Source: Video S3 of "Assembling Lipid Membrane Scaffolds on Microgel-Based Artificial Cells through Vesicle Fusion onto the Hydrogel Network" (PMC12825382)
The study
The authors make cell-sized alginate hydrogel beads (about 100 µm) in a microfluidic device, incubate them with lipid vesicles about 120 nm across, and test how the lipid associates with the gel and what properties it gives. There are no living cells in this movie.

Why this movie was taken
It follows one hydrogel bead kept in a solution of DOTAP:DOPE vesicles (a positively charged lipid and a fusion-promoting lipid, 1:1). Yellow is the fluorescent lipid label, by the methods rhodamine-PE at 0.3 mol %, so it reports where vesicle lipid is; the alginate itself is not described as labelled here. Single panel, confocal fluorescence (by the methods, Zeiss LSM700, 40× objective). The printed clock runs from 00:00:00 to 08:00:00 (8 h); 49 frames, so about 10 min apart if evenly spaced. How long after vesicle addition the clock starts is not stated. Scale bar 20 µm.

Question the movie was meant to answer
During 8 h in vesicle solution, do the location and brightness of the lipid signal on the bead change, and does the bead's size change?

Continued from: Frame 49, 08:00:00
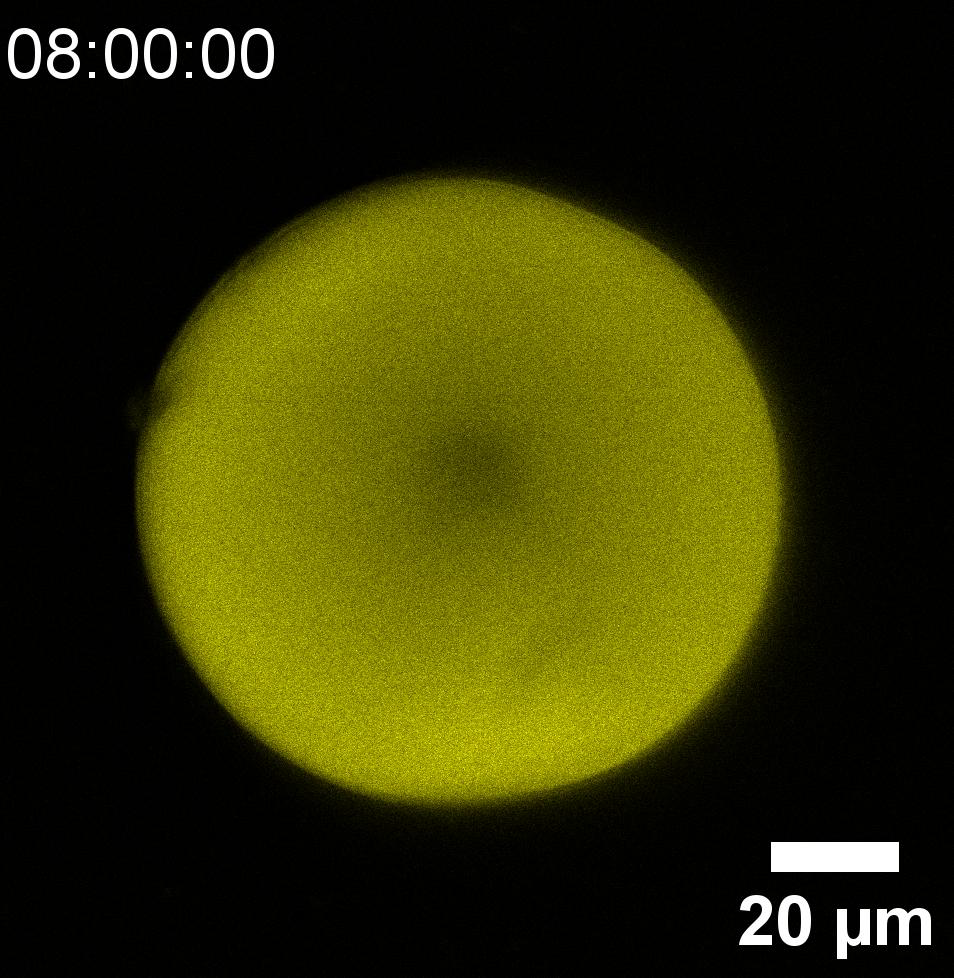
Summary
The bead is a negatively charged alginate gel that takes up lipid from positively charged DOTAP:DOPE vesicles, probably by electrostatic binding. At clock 00:00 the rhodamine-PE signal already forms a peripheral shell about 6 µm thick around a dark core. The signal then spreads inward behind a gradual front, reaching about 16 µm deep at 2 h, 24–25 µm at 4 h and 33 µm at 6 h. The outer gel brightens fastest in the first 40 min, pauses as the solution empties, then keeps rising ever more slowly, ending about 50% brighter than at 1 h. Outer sites therefore fill most quickly but not completely, while later lipid passes through to free alginate. By 8 h the signal fills almost the whole gel, leaving a blurred central dip about 17 µm across.

The surrounding solution darkens early, consistent with vesicle depletion. The bead contracts mostly in the first hours and is nearly stable by about 5–6 h, probably because lipid neutralises alginate charge. Neither charge nor the form of the lipid inside the gel (whole vesicles, ruptured membranes or complexes with alginate) is visible here.

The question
Yes to all three for this bead. Lipid moves from a peripheral shell (00:00) through a deepening layer (02:00, 04:00, 06:00) to nearly the whole gel (08:00). The signal on the bead brightens, strongly at first and slowly afterwards, while the core brightens throughout and most in the later hours. Bead diameter falls about 6%, from roughly 105 to 99 µm, or about 16% in volume if the bead is spherical. About 40% of this occurs in the first hour and about 85% by 4 h.

The movie answers clearly for location and size, and partly for brightness: bleaching, stray light and light loss within the bead are uncorrected. Four beads in the companion movie (Video S2) also fill inward and shrink by 5–7%, so the behaviour is not peculiar to this bead, though their cores are less filled at 8 h. No vesicle-free control and an unknown vesicle-addition time remain limits, and the cause of shrinkage is untested.

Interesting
1. The lipid front advances at a nearly steady 4–5 µm per hour from 1 to about 6 h, although the solution looks almost empty by 1 h. The bead's summed signal still roughly doubles after that, so lipid must keep arriving from outside as well as moving inward. This could mean diffusion to binding sites that fill in turn, supplied by a trickle of captured vesicles. I am confident of the pace, much less of the mechanism. Varying vesicle dose, washing vesicles away at 1 h, and photobleaching recovery inside the gel would separate these.

2. Contraction largely ends while loading continues. The outer gel may set bead size early, or cross-links may resist further compaction. In other polyelectrolyte gels, replacing counterions with large opposite charges also shrinks the network (PMC7558656). I am confident of the timing, moderately of either cause. Neutral vesicles, varied salt and stiffness measurements during loading would test it.

3. One side stays 30–45% brighter and fills 2–3 µm deeper for the first several hours. The brightness difference may be partly optical, because all four beads in the companion movie are also brighter on the same side of the field. The greater depth points more to gel density or vesicle access. Firm binding is not required: lipid in a newly made coat refills a bleached patch within minutes (Video S4). I am fairly sure of the asymmetry, unsure of its cause. Rotating the sample, fluorescent alginate, 3D stacks and gentle mixing would help, as would two-colour sequential vesicle loading.

